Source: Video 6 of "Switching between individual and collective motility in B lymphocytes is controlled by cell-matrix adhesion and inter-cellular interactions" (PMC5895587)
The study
The authors film human B lymphocytes (the EBV-transformed JY line and primary blood B cells) on flat surfaces coated with collagen IV or fibronectin, and measure how they move alone and in groups.

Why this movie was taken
To follow single cells in a crowded population. GFP-expressing JY cells were mixed with unstained JY cells at 1/40 and seeded at high density. After 6 h they were imaged in brightfield (grey) and GFP for another 6 h, one image per 30 s, with a 10x objective. Coloured cells are the GFP cells, coloured by the size of the group they are in: probably red for isolated, green for 2-5 cells, blue for 6 or more (code taken from another figure of the paper). The first and last frames differ in cell density and scale-bar label (50 pixels, then 50 µm), so the file probably shows separate clips one after another, perhaps one per matrix; which is which is not known. No clock is printed.

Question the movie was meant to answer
Is a cell's motility related to the time it spends alone or in groups, and does this differ between matrices?

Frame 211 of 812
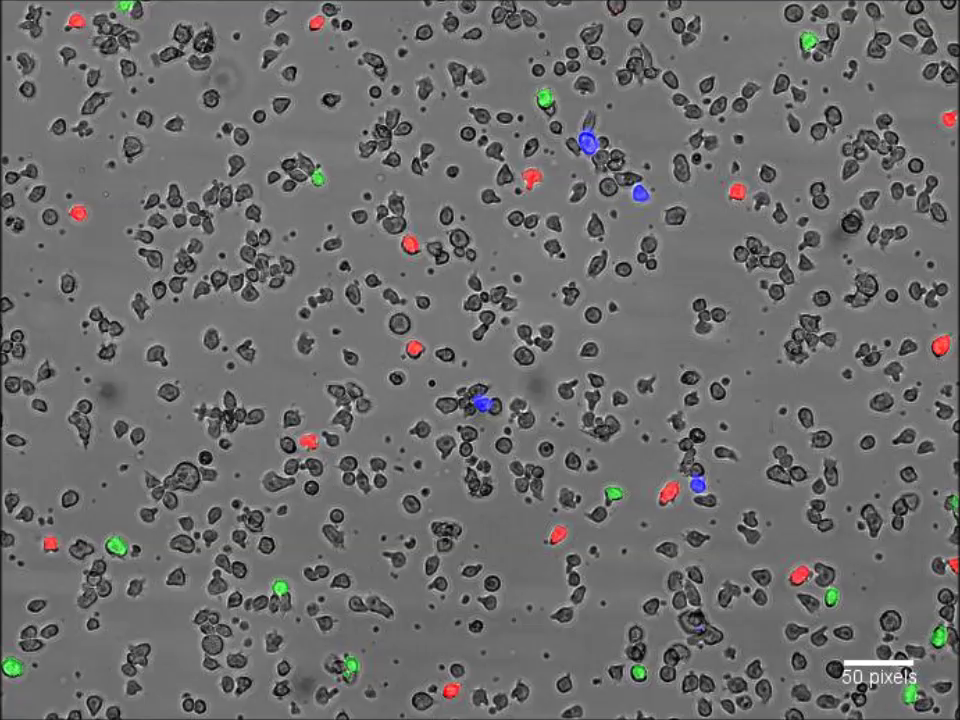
JY cells are EBV-transformed human B lymphoblasts, here settled on collagen IV, as the opening card states. In other work, lymphocytes crawl in an amoeboid way: actin pushes out a leading edge, integrins grip the matrix weakly and briefly, and myosin retracts a narrow rear, the uropod. EBV-transformed B cells also clump, largely through LFA-1 binding ICAM-1 (PMC5705804), so each JY cell is probably pulled between crawling on matrix and holding a neighbour. The sparse GFP cells let individuals be followed through the crowd, to ask whether motility goes with time spent alone or in groups.

At the start of the recording, by protocol about six hours after seeding, the population is only partly aggregated. Roughly 590 cells share the field as singles, pairs and loose, irregular clusters, with no large compact aggregates. By the card's code, most GFP cells are isolated or in groups of 2–5, and only four or five belong to groups of six or more. Many cells, alone or at cluster edges, are teardrop-shaped or carry protrusions, which suggests polarized, motile cells; others are round and may be weakly attached, resting or nearing division. One frame cannot show speed, or whether these clusters are growing, stable or exchanging members.

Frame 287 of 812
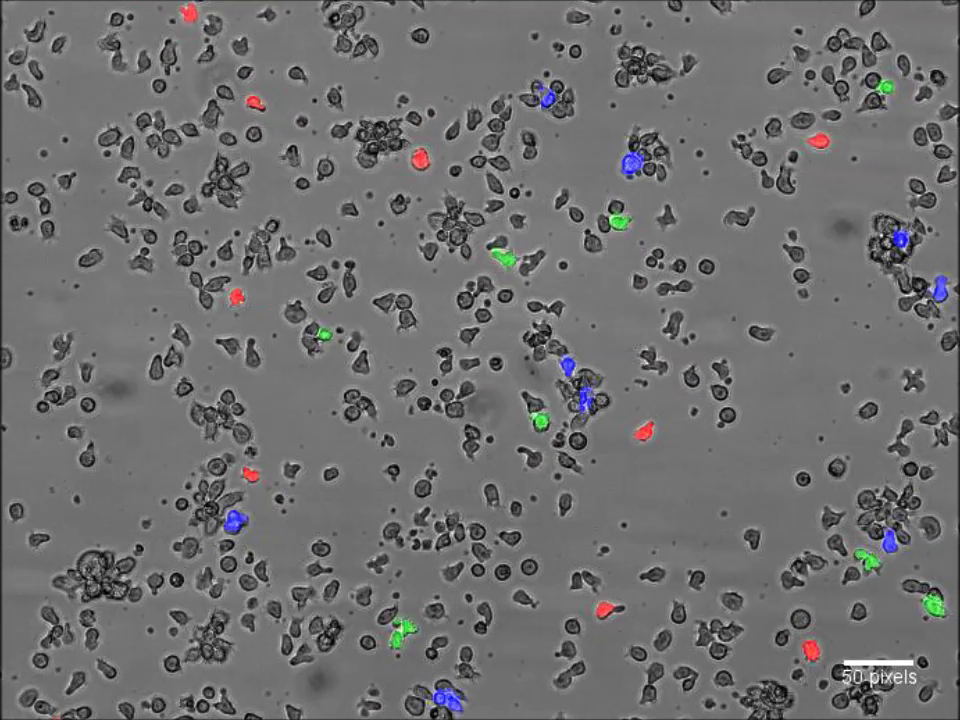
The JY cells are shifting from a scattered population toward aggregation. Over about 4.6 h (12 h spread over the clip's 200 frames, 3.6 min each), loose chains and small clumps gave way to denser clusters separated by emptier matrix. The share of cell area in crowded patches roughly doubled, from 8% to 18%. GFP cells in groups of six or more rose from 4 or 5 of about 34 to 9 of about 27, while isolated ones fell from about 16 to 10. The GFP samples are small, and cells may leave the field.

Clusters move and reshape, sometimes meeting in sprawling masses and then tightening. Cells gather around one large round cell, and the group ends about eight cell diameters away after a much longer, looping path. Clusters move in different directions, so bulk flow is unlikely to explain this, and active crawling probably does.

Division also makes neighbours. About 45 min in, a round GFP cell cleaves into two round daughters, which then spread and crawl while staying joined end to end. Cells in several clusters likewise radiate like petals from a shared centre. In other work, ICAMs concentrate in the uropod and help cell contacts there (PMC10886500), so narrow rears could be the holding points. Many single, polarized cells remain, so capture is incomplete.

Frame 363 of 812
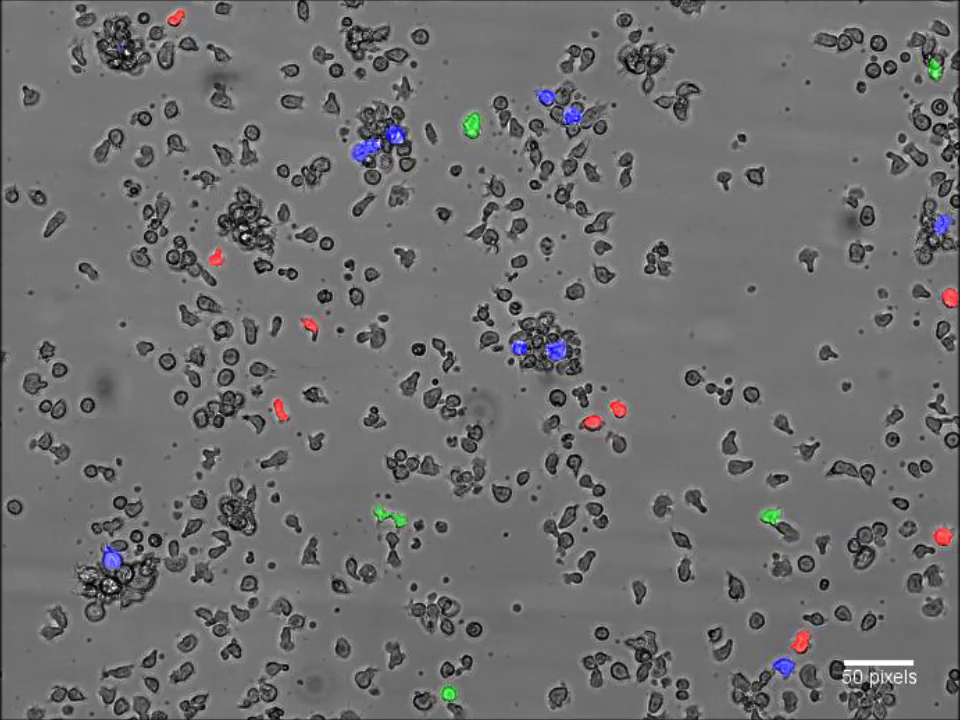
The JY aggregates are now tightening more than multiplying. Over about 4.6 h the central loose groups joined and rounded up, and the petal-like group to their upper left packed together. This would fit cells trading matrix grip for LFA-1–ICAM-1 contacts. Strong ROCK-driven contraction is probably not needed to aggregate, since a companion movie shows many large JY groups on collagen IV under Y27, a ROCK inhibitor. About 10 of 25 GFP cells are in groups of six or more, against 9 of 27 earlier, and about 9 are isolated. The share of all cell area in crowded patches stays near 18%, so aggregation has reached a plateau.

Membership turns over beneath that plateau. The central cluster starts and ends with two GFP cells, but in between GFP cells repeatedly leave its edge, touch it again or pass by; a round one lingers at the rim for hours before being drawn in. A radiating cluster near the right margin breaks down within about an hour to a loose handful. The group with the large round cell, which travelled earlier, now stays almost in place.

The two sisters from the earlier division are still joined end to end as they crawl. Their label alternates between isolated, 2–5 and six or more, so individual class changes need caution.

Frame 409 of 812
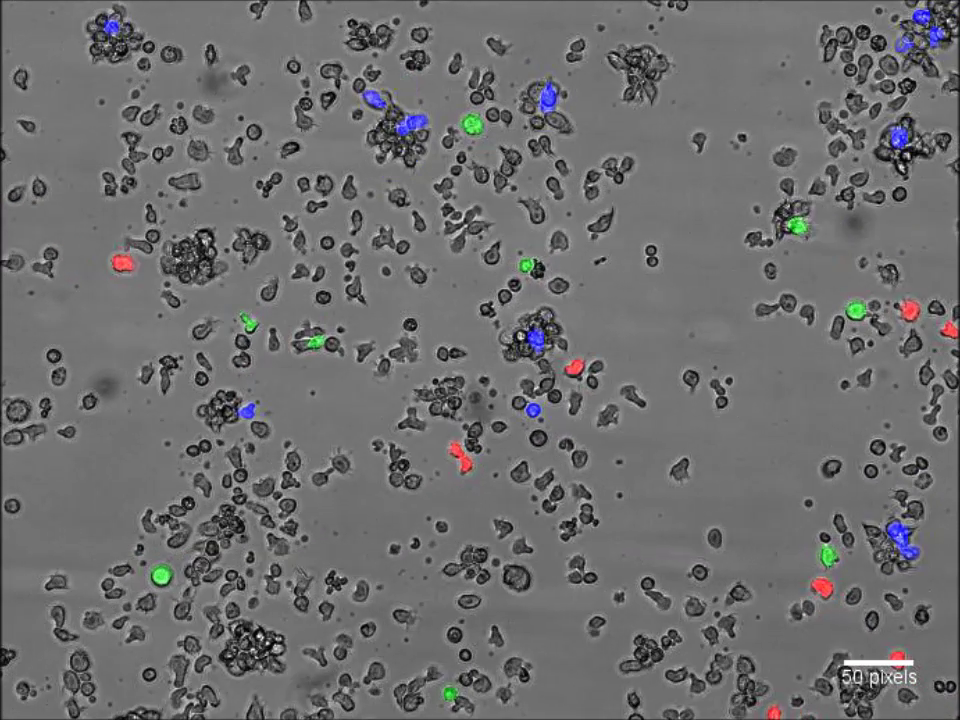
JY clusters keep exchanging members over about 2.8 h while the population packs further: the share of cell area in crowded patches rises from about 18% to 26%, helped by a large cluster that enters at the lower edge. About 13 of 30 GFP cells are in groups of six or more, close to the earlier 10 of 25.

Escape is now clear. One of the two GFP cells in the central cluster shifts to its rim, stays there as a round cell for over an hour, then separates and ends beside a small clump farther up. In the cluster to the upper left, one GFP cell pulls out, wanders alone for about half an hour, rejoins, crosses to the far side, leaves again and touches it once more. Another touches a cluster farther to the left twice, then crawls roughly nine cell diameters and ends at the edge of a different cluster. Probably LFA-1–ICAM-1 contacts turn over fast enough for matrix traction to pull cells free.

Whole clusters also travel. As the big cluster moves inward, the lower-left cluster with the large round cell moves out of view and sheds its round GFP cell. That cell shifts a few diameters as the group departs, then stays nearly still for almost two hours, so leaving a group need not mean continued crawling: neighbours can abandon a passive cell.

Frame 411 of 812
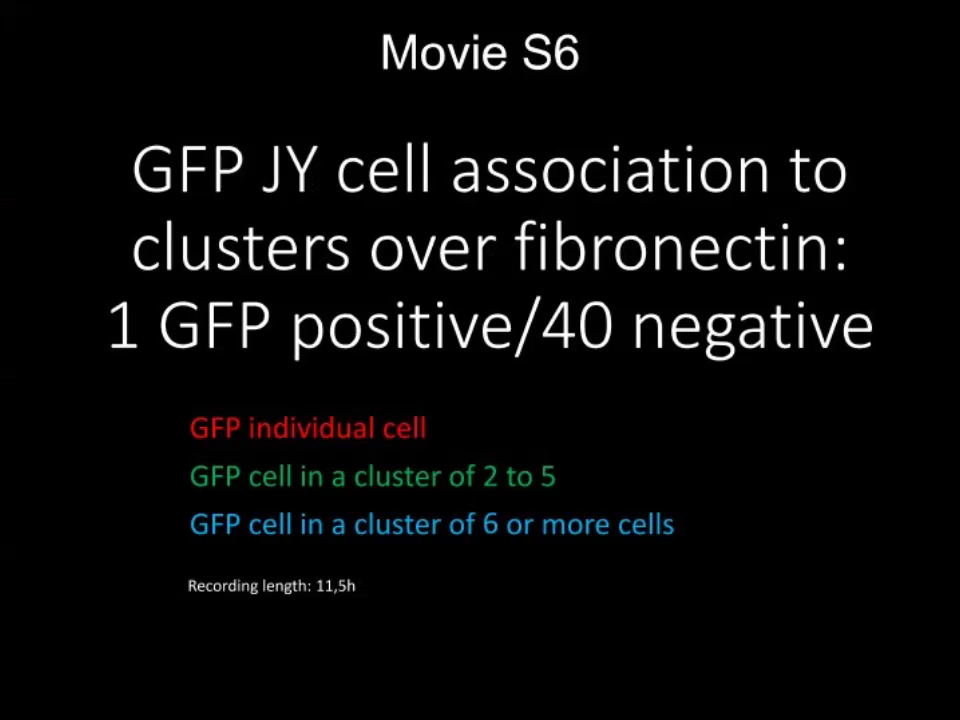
No cell behaviour is visible here: the first clip ends and a title card introduces a separate JY population on fibronectin. The earlier clip's own card named collagen IV, so the two clips compare the matrices directly. Differences in clustering after this cut must be read as differences between cultures, not as the same cells changing.

The card repeats the group-size code (alone, 2–5, six or more) and the 1-in-40 mixing, and gives 11.5 h of recording. The collagen IV card gave 12 h, which over its 200 frames is 3.6 min per frame. Both exceed the 6 h stated for the protocol, so absolute times could be up to twofold too long, but the order and proportions of events are unaffected.

In other work, lymphocytes bind fibronectin through α4 integrins or α5β1, and collagen IV through others such as α1β1 (PMC7873891). A different matrix grip could shift the balance between crawling and LFA-1–ICAM-1 cohesion, which the next clip can test.

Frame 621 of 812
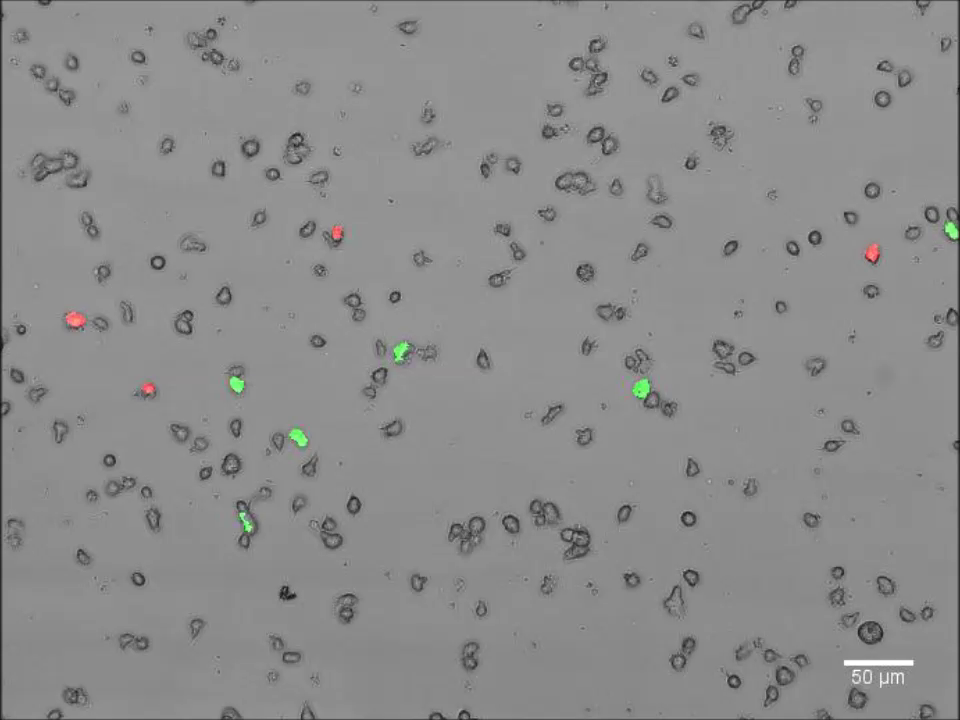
The fibronectin recording opens here, so this is its starting state, with the JY cells mostly dispersed. Of about 10 GFP cells, four are classed as alone, six in groups of 2–5 and none in six or more. Unstained cells agree: mainly singles, pairs and short, loose chains, without tight aggregates. The fair comparison is the start of the collagen IV clip, where only 4 or 5 of about 34 GFP cells were in large groups. The share of cell area in crowded patches is about 8% in both openings, so the two cultures begin about equally dispersed.

Many cells are teardrop-shaped, elongated or spiky, suggesting polarized cells gripping the matrix, so failure to adhere probably does not explain the dispersal. The field is sparser, with roughly 250 cells against about 590 at the collagen IV start, so fewer collisions could delay grouping whatever the matrix does. Stronger traction through α4 or α5β1 integrins might also pull cells apart before LFA-1–ICAM-1 contacts consolidate.

This single view of the new culture cannot show speed, or whether small groups are forming or breaking up.

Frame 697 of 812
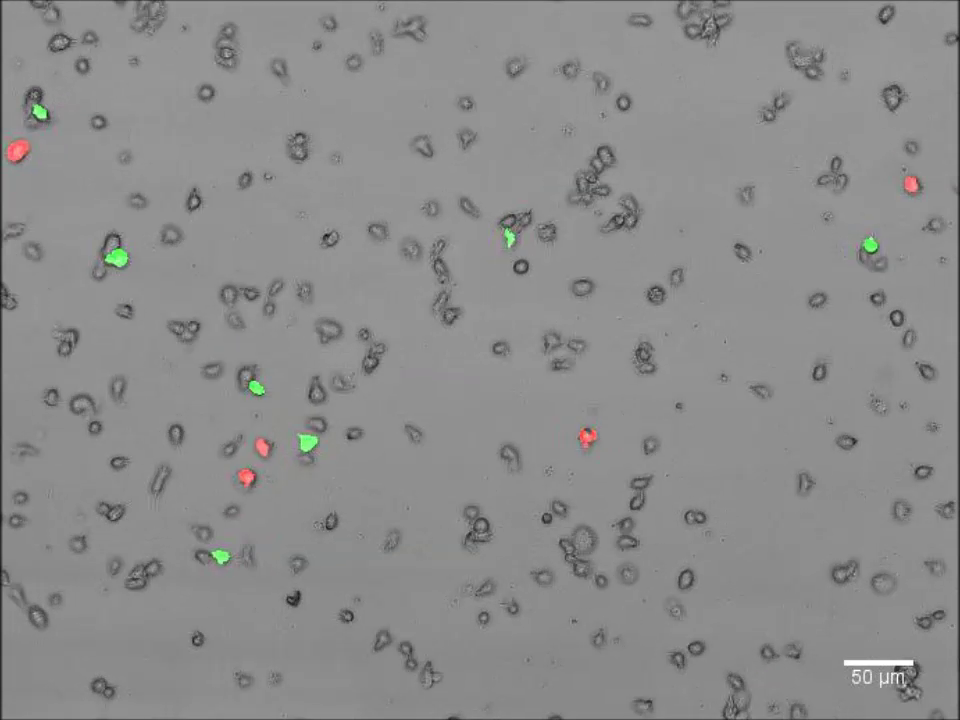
On fibronectin, the JY cells meet and form small groups, but aggregation hardly advances. Over about 4.6 h (11.5 h spread over the clip's roughly 190 frames), the share of cell area in crowded patches moves only from about 8% to 10–12%. GFP cells in groups of six or more go from none to about two, briefly three, and the none in the last image looks like a momentary dip; the final count is five alone and seven in groups of 2–5. On collagen IV the crowded share doubled over the same first 4.6 h, but among twice as many cells.

Contacts can last. Near the left margin, a loose cluster holds a GFP cell for over an hour before coming apart and leaving that cell with one neighbour. So cells cohere once they meet, and a low rate of encounters may slow grouping as much as matrix traction pulling cells apart.

Motility is uneven. A few GFP cells, mostly alone, barely shift while others relocate by several cell lengths. Two apparently change class because neighbours arrive or leave, and some are called six or more with only two or three cells near them. Isolation therefore does not by itself imply fast crawling, and brief class changes mean little.

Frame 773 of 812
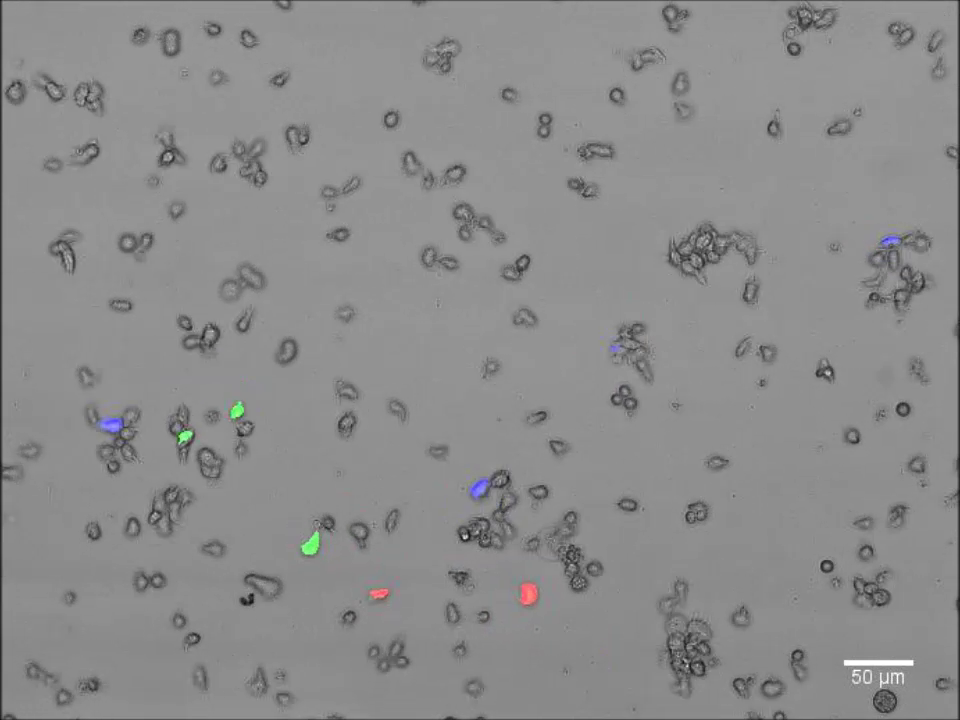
On fibronectin, the JY cells now aggregate in earnest. Over about 4.6 h, the share of cell area in crowded patches rises from about 11% to 25%, mostly after the midpoint, and dense clusters stand where mostly pairs and loose chains lay before. GFP cells in groups of six or more fluctuate between none and four, ending at four of nine. Cell number barely changes, so cells are gathering rather than multiplying.

GFP cells join and leave the lower-central clusters. The large GFP cell that had stayed isolated joins one for roughly 45 min and leaves; another then stays in a dense cluster for about an hour.

Recruitment around slow cells is clear. The GFP cell near the right margin stays within about one cell diameter, yet has a few neighbours, then is alone for over two hours, then becomes the centre of a rosette of cells, loses some and ends in a group of six or more. Another, on the left, apparently passes from alone to a large group as cells gather around it.

A teardrop-shaped GFP cell keeps its narrow end against a tiny, immobile round body for over an hour, with an unstained cell resting beside the same body. Its rear may be stuck to this anchor on the matrix, probably debris or a cell remnant, rather than held by the neighbour.

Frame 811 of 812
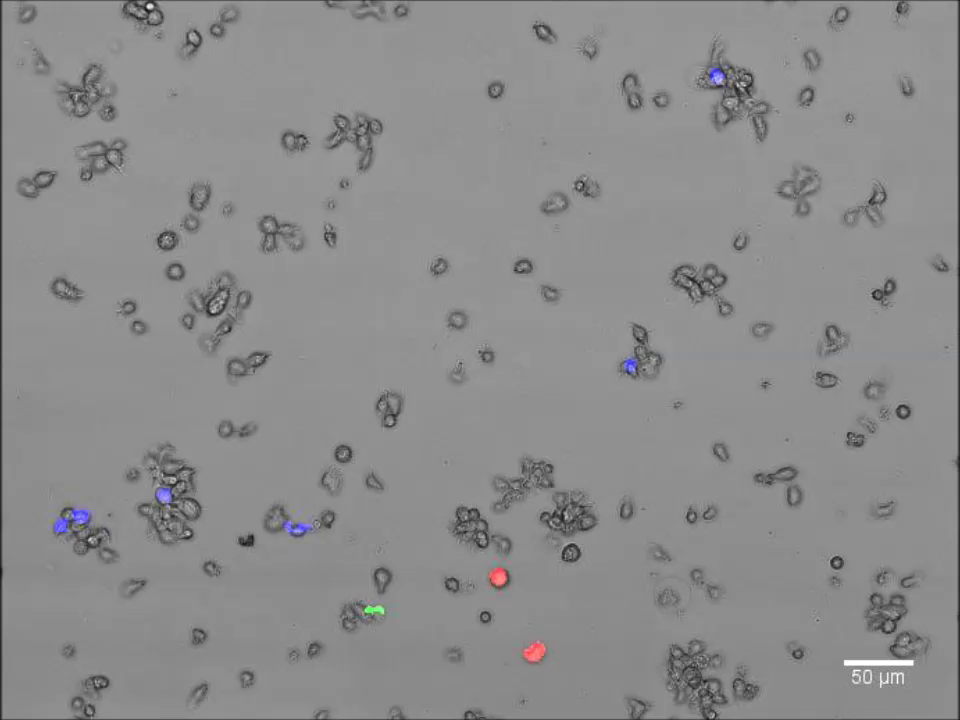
On fibronectin, the JY cells keep aggregating, but larger groups still trade members. Over about 2.3 h, the share of cell area in crowded patches rises from 25% to 35%, above the 26% reached on collagen IV, although this field holds only about half as many cells. GFP cells in groups of six or more go from four to six of nine, though one of the six visibly touches only a few cells.

On the left, two clusters meet, bringing three GFP cells together. Within about 20 min they split: two GFP cells leave with a group moving down, and the third later joins a dense cluster below. Whole groups therefore fuse and divide, probably because traction in different directions breaks recently formed LFA-1–ICAM-1 contacts.

The lower-central GFP cell ends round and alone after its neighbours separate from it, while the large isolated one shifts about three to four diameters. Grouped cells often travel farther, so here isolation does not mean faster movement. The teardrop cell reshapes repeatedly and swings around the same fixed body, its tail returning to one spot even after brief gaps, so that anchorage outlasts most cell contacts here. With so few GFP cells, and aggregation still rising as the recording ends, a matrix difference remains unproven.

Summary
JY B lymphoblasts crawl while gripping matrix and holding neighbours. The balance probably sets group size: integrin traction carries cells together or pulls them apart, and LFA-1–ICAM-1 adhesion retains those that meet. No molecule is labelled, so this mechanism comes from other work (PMC5705804, PMC10886500).

The cards give 12 h on collagen IV and 11.5 h on fibronectin, about 3.6 min per frame in both (the protocol says 6 h, so times could be up to twofold too long). On collagen IV (frames 211–409), loose groups compacted and moved as units. The share of cell area in crowded patches rose from 8% to 18% in 4.6 h, held there, then reached 26%; GFP cells in groups of six or more rose from 4 or 5 of 34 to 13 of 30.

On fibronectin, a culture half as dense started equally dispersed (8%, frame 621), reached only about 11% after 4.6 h (697), then 25% (773) and 35% (811). GFP cells in large groups went from none of 10 to six of nine. In both clips, groups gained, lost and exchanged members.

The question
The movie answers this partly. Over 7.2-min steps, lone GFP cells moved a median of about 6 µm on both matrices (taking one scale for both clips). Those in groups of six or more moved about 9 µm on collagen IV, within error of lone cells, and about 17 µm on fibronectin, from 16 short tracks with an uncertainty that still overlaps. So isolation does not bring faster movement, and grouped cells may travel more, sometimes carried by their cluster. Class calls are noisy, typically lasting only one or two of these steps, and often changed because neighbours arrived or left (363–409, 697–773).

The matrix comparison is not settled. Aggregation came earlier on collagen IV, but that culture was denser, and by the end the fibronectin cells were at least as crowded. The paper's other 12-h movie of unlabelled JY cells shows larger clusters on collagen IV than on fibronectin, one field each. Tracks from density-matched replicates are needed.

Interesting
1. Whole clusters travel, meet and split (frames 211–287, 363–409, 773–811). Clusters could be moving collectives, or be dragged by a few strong crawlers. I am fairly sure of the movement, unsure of the cause. Tracking several labelled cells per cluster, with traction-force imaging, would separate these.

2. Narrow rears seem to hold on. A GFP cell divides at frame 223 and its daughters stay joined end to end, apparently to frame 409 (about 11 h); cells in clusters radiate like petals; one teardrop cell pivots on a small fixed body for about four hours (745–811). The sister link could be an uncut midbody bridge or uropod adhesion. I am fairly sure of the geometry, unsure of the bond. Midbody, ICAM-1 and actin reporters, with LFA-1 blockade, would test it.

3. Nearly immobile GFP cells gain and lose neighbours (363–409, 697–773). One on fibronectin stayed within a cell diameter while a rosette formed around it. They could be near division, poorly polarized or unhealthy, and might seed groups passively. I am fairly sure they move little, unsure of their state. Cell-cycle and viability reporters, compared with recruitment around each cell, would test this.

